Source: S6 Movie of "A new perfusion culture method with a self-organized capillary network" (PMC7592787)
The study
The authors grow human umbilical vein endothelial cells (HUVECs) in a fibrin/collagen gel in a glass-bottom dish split by a glass separator, with lung fibroblasts in separate gel at the dish edge. After about a week the cells form a network; both ends are cut open and a difference in medium level drives flow through it. Not every part of the network receives flow.

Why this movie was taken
It belongs to the long-term flow experiment and follows one region that receives no flow; a companion movie follows a region with flow. It is a single greyscale panel. The bright signal is probably RFP-labelled HUVECs, but the caption does not name the label. Frames are one day apart. The file has 22 frames, fitting the matching figure (day 0 to 21), although the caption says 30 days. Frames from different days were probably aligned by software. No clock or scale bar is printed.

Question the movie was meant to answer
What happens over the following weeks to the shape, width and connections of endothelial structures in a region without flow?

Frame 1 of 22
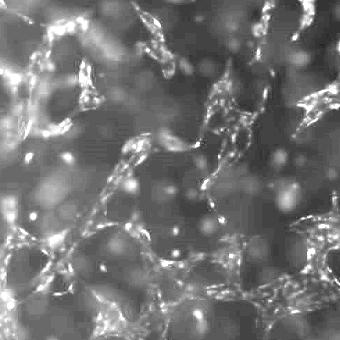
Endothelial cells from umbilical vein (HUVECs) have assembled into a branching, capillary-like network inside a fibrin/collagen gel. In such cultures, the cells link into cords, hollow them by merging vacuoles or parting cell junctions, and remodel the gel with proteases, while fibroblasts at the dish edge supply growth factors such as VEGF and HGF. Flow normally adds a further cue: shear stress, sensed at junctions and the cell surface, promotes survival and stabilises vessels, whereas unperfused branches in living tissue often regress. This region receives no flow, so the experiment asks what the cells maintain on soluble signals, matrix and neighbour contact alone.

At day 0 the network is well formed but uneven. Wide, multicellular segments join around rounded islands of gel, and a long branch rises from this connected part toward a blunt, broader end. Elsewhere, shorter segments taper to thin tips or beaded strands, which could be sprouts, retracting ends or vessels leaving the focal plane. Several segments have bright margins around a dimmer interior, suggesting lumens, though widefield-like blur cannot prove them. The label, probably RFP, is granular within the cells, perhaps held in vesicles. Compact, isolated round bodies are probably unincorporated or dying cells, some out of focus.

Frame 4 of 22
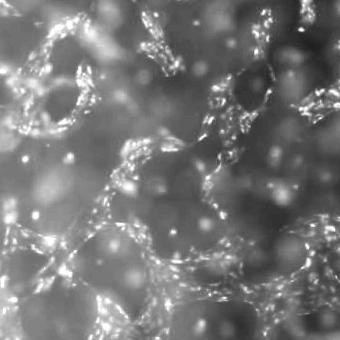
Over three days without flow, the endothelial cells keep most of their network and nearly close two rings, but they already thin the foot of one branch. Near the upper short segments, thin processes now almost enclose a rounded gel island and reach the segment above. The other ring, on the opposite side, gains a more continuous wall. Cell migration and new junctions between neighbours probably drive this, though structures moving into focus could contribute.

The long branch's upper half fills with denser granules, while its base, a broad cord at day 0, thins to beaded strands, so cells may be shifting toward the upper end. That end now runs through a tapered piece and a thin bridge to the neighbouring cluster, so what I called a blunt end is probably a narrow connection, partly out of focus at day 0. The thin beaded strand below that cluster persists but does not advance.

The label has also broken into more discrete granules, perhaps because stable RFP accumulates in lysosomes; this alone does not indicate cell death.

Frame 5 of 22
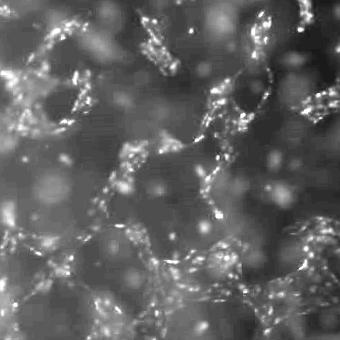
Endothelial cells in this unperfused region now begin to redistribute along their segments, gathering into compact patches while some links between them weaken. The long branch pulls into a denser upper mass, and the tapered piece beside it shortens into a wedge, still tied to the upper cluster by a thin bridge. At the branch's base, the beaded link to the connected network becomes sparse and almost broken. Along the wide lower segment, a rounded, granular mass appears beside a formerly dim interior; cells may have bunched there or spread over a lumen, though a focus shift could also reveal it.

Actomyosin contraction and migration toward neighbours, with too few cells to cover the stretched links, would probably produce this pattern. Without shear, little may favour keeping those links wide, but one day cannot establish regression. The fine upper ring and the beaded strand persist, so remodelling is local rather than general collapse.

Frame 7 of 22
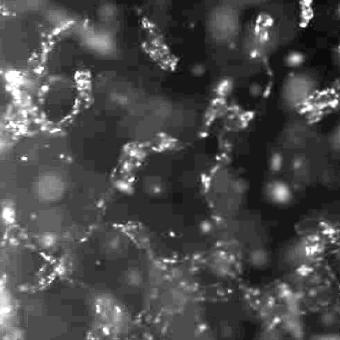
Between days 4 and 6, the endothelial cells give up several of their thinnest links, and the upper ring, which looked reinforced by day 3, proves transient. By day 5 its finer process toward the upper segment is gone and the opposite one no longer reaches the lower cells; by day 6 that process hangs free with a bright tip while the cells below have bunched up. The bridge from the wedge to this cluster also parts by day 5, leaving a faint wisp. The wedge itself rejoins the long branch's denser mass.

Thin links probably fail where contractile tension exceeds junction and matrix adhesion, and the freed cells recoil toward their neighbours. This selective loss resembles pruning of unperfused vessels, but lack of flow cannot be proved the cause here. In the wide lower network, a smooth curved margin on day 5 breaks into clumps by day 6, suggesting wall remodelling. The darker day-6 image may hide faint strands.

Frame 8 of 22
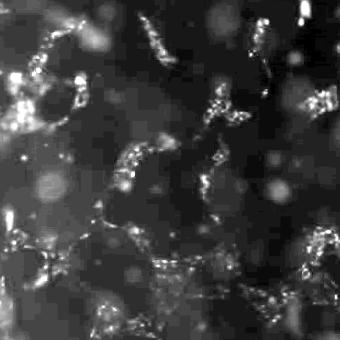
Between days 6 and 7, the endothelial cells narrow and compact several segments while losing material from the links between them. The isolated upper segment shrinks from a broad granular tube to a slender cord, its width nearly halved while its length holds, and a segment beyond the upper cluster loses its dim centre and fills in. This could mean lumens are collapsing where no flow or pressure distends them, though cell contraction or a focus change could look similar. The upper cluster draws into a Y-shaped mass and parts from the beaded strand below it, which is left as a chain of islands. The long branch is now little more than a central curved segment, with a small stub at its former base. The large side ring reinforced by day 3 is weakening too, as its outer limb shortens and its lower wall thins. The day-7 image is dark enough to hide faint strands.

Loss is not uniform: near the former base, a tapered tip of the lower network now meets the stub through a fine process, forming a small Y-junction. Sprouting or migrating cells probably made it. Since the long branch joined the network about here until day 3, this looks more like a contact remade than a new branch, but whether it lasts or carries a lumen is unknown.

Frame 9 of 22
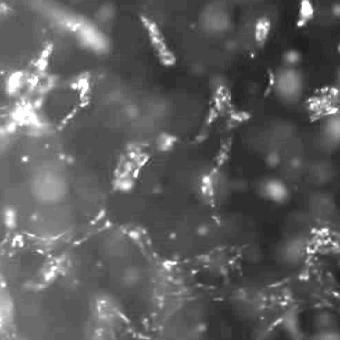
Over day 7 to 8, the endothelial cells divide into two behaviours: the upper network breaks into compact islands, while the lower network stays connected. The central curved segment loses the neck to its rounded end, which was the wedge. Above the large side ring, the upper limb parts from the neighbouring segment, and the ring's lower wall, now drawn toward the opposite limb, barely reaches the main cell mass. The thin process below the far upper segment breaks into fragments, and that segment rounds up. Tension along sparsely covered strands probably still drives this.

Below, the Y-junction's strands become more continuous, and smooth, fine arcs appear along the network margins, suggesting stretched cells under tension. Loss is also partly reversible: the upper cluster opens into limbs, one extending thinly toward the rounded end along the path of the bridge lost by day 5, and the strand beneath the cluster nearly meets it again. The separation I described at day 7 was therefore temporary or incomplete, although the brighter image may reveal strands hidden earlier.

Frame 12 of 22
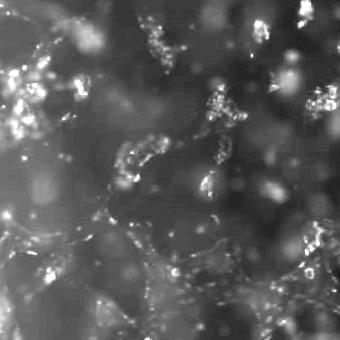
Between days 8 and 11, the endothelial cells keep exchanging contacts, so the upper region is not simply breaking into inert islands as I suggested at day 8. The central curved segment rejoins its rounded end by day 9 and becomes continuous. By day 11 its bright margins enclose a dimmer interior, perhaps a lumen reopening without flow. By day 10 it also extends a fine process toward the Y-junction, where the long branch was once rooted, and a beaded thread toward the upper cluster; both remain, sparsely, at day 11. The isolated upper segment widens again and puts out a side process, so its day-7 narrowing was not lasting collapse.

The large side ring does fail: its lower wall detaches from the outer limb by day 9, then shrinks to a small remnant, probably through retraction or cell loss. The upper cluster and the strand beneath it nearly separate again, and the lower network's margins become more sparsely beaded, including the Y-junction's lower arm. Links therefore turn over, with gains mostly thin and possibly short-lived.

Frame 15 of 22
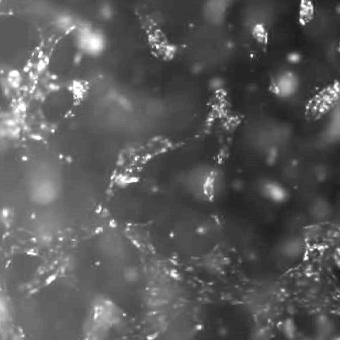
Endothelial cells that still touch neighbours consolidate their links between days 11 and 14, while isolated groups compact. The central curved segment draws out into a tapered strand: its beaded thread to the upper cluster becomes nearly continuous, and its other end sends a thicker granular process toward the Y-junction. These links have now lasted about four days, so they are less fleeting than I suggested. Cells probably migrate onto them and pull the segment straighter, though nothing shows that the threads carry a lumen.

My day-11 verdict on the large side ring was premature: by day 12 cells extend from both sides of its lower wall, and they nearly enclose the gel island through day 14, leaving a small gap. The adjoining mass also stretches a band with fine, taut margins toward the upper segment.

By contrast, the isolated upper segment loses its lower tail and rounds at that end, and the link from the upper cluster to its strand strengthens, then thins again. Without flow, contact and tension may favour which links persist.

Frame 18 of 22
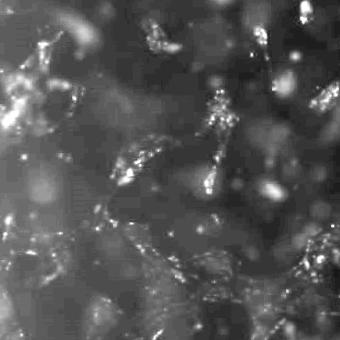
Endothelial cells now lose the links I described as consolidating at day 14, so contact and several days' persistence did not make them permanent. The central curved segment keeps its beaded thread to the upper cluster through day 15, but the thread thins by day 16 and is parted at day 17. At its other end, the process toward the Y-junction dwindles to a faint wisp, and the segment shortens into an island with a bright end. Its cells probably recoiled as sparsely covered threads gave way under tension.

Remodelling continues elsewhere. The upper cluster gathers in as the link to its strand becomes continuous and narrow. The far upper segment extends a fine thread to the rounded body below, retracing the process that broke up by day 8. At the large side ring, cells build a thick band along the upper wall while the outer limb and lower wall become sparse, perhaps through migration around the gel island. The adjoining band narrows into a forked cord. Blur at day 16 exaggerates the thickening, but the new wall remains at day 17. Without flow, cells stay active but do not restore wide, stable connections here.

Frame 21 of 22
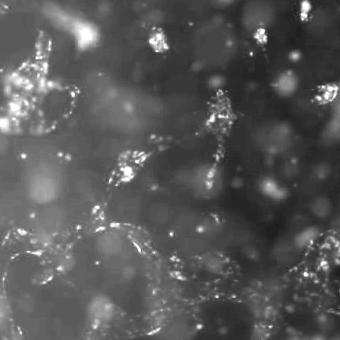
Endothelial cells briefly restore the central segment's links, then gather inward again. By day 18 that segment reaches both the upper cluster and the Y-junction; by day 20 it is a compact body, with a small clump stranded on a faint thread to the cluster. The recoil I inferred at day 17 was therefore reversible, or the poorer image hid surviving threads. Contraction probably keeps draining cells from these links. The isolated upper segment likewise rounds up, its length nearly halving since day 17, and the far upper segment loses its thread.

Cells that remain connected instead extend thin walls. Around the large side ring, the upper band shrinks while the outer limb and lower wall form a nearly complete beaded arc. Its adjoining cord broadens into a web, then projects as two parallel margins, possibly a lumen. Between days 19 and 20, smooth arcs come to border wide, dim spaces in the lower network. Several of these spaces sit where rounded gel islands lay at day 0, so the arcs are more likely cells stretched around gel than dilating lumens, though a focus shift could also reveal them.

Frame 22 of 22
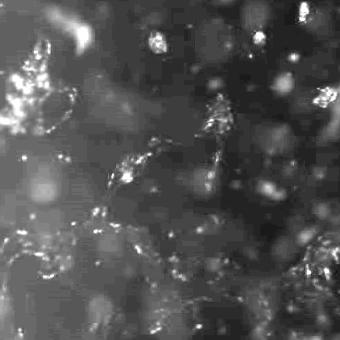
By day 21, endothelial cells still remodel locally, but they have not restored the wide, connected network seen at day 0. The central segment loosens from its compact form and draws out again, its stranded clump becoming a fine, curved strand toward the upper cluster, though a gap remains. Cells probably still pull and migrate along this path. The strand below the upper cluster thins, and a small isolated group tightens into a smooth ball, perhaps rounding up or dying.

At the large side ring, the beaded outer wall persists while the adjoining mass gathers into coarse, bright clumps and its paired margins shorten. In the lower network, the smooth arcs around the gel islands break into sparse dashes, although loss of fine image detail may hide thin walls.

Over three weeks without flow, cells and some walls endured while wide segments gave way to islands and sparse, changing links. The isolated upper segment shows this most plainly, its length falling to under a third of its day-0 value. Attributing this to absent shear requires the perfused companion region.

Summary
Without flow, HUVECs in this gel must hold their network using matrix adhesion, neighbour contacts and soluble factors, including those from fibroblasts. At day 0, wide, branching segments joined around islands of gel, some with bright margins suggesting lumens. Until day 3 the cells nearly closed two rings, though the base of the long branch already thinned. From day 4 they gathered into patches and thin links parted. By days 6–8 one ring had opened, several segments had narrowed, and the upper network was breaking into islands, probably because contraction outpulled sparsely covered strands. In developing vessels, regression likewise proceeds by cells migrating out of poorly perfused branches, largely without death (PMC4401640).

Loss was not one-way. Cells re-formed links between days 9 and 14, lost several by day 17, briefly restored some at days 18–19, then gathered inward by day 20. The large side ring's outer wall opened and was rebuilt as a thin, beaded arc. By day 21, compact islands, fine strands and faint arcs had replaced most wide segments. Many labelled structures remained, so the region regressed and remodelled without disappearing.

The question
Without flow, endothelial structures became shorter, narrower or more compact, and connections became fewer, thinner and less stable. Day 0 (frame 1) against day 21 (frame 22) shows the net change best; frames 5–9 show the main early fragmentation, and frames 12–22 show repeated reconnection and loss. Isolated groups rounded up (one fell to under a third of its length), while the lower network became faint and sparsely beaded.

The movie answers partly. Change in shape and loss of connections are clear, but width is less certain because focus, brightness and image detail vary, and lumens cannot be confirmed. Nor can it show that missing flow was the cause. The area of in-focus labelled structure falls by over a third here, but by about 30% over the same three weeks in the perfused companion, so fading signal alone is not evidence of regression. The companion starts denser and remains a broad field of vessels, and its caption reports dilation; compaction into separate islands is the more telling contrast, but replicate regions are needed. In another HUVEC co-culture, static networks were nonviable beyond two weeks while perfused ones stayed connected for three to four (PMC10745711).

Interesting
1. Cells repeatedly rebuilt links along similar paths, notably from the central segment to the upper cluster (lost by day 5, present on days 11–15 and 18–19, and partly redrawn at day 21) and below the far upper segment. They may follow leftover basement membrane; reuse of such sleeves has been reported after brief regression in tumours but was not seen after 30 days in the cornea (PMC6863948). Recurrence: fairly sure; cause: a guess. Stain collagen IV and laminin, and image hourly to exclude threads that merely faded from view.

2. Isolated groups compacted while some still-connected cells formed thin arcs and strands. Connections may supply tension that keeps cells spread. Moderately sure of the pattern. Cut selected links by laser, inhibit myosin, and follow shape; a caspase reporter would separate contraction from death.

3. The label became more granular within days and stayed so, and the perfused companion looks similarly granular. Stable RFP collecting in lysosomes, where it resists breakdown (PMC9385206), fits both regions better than autophagy raised by lack of flow. Confident of the granularity, unsure of its meaning. Co-label LAMP1 and LC3 in both regions.

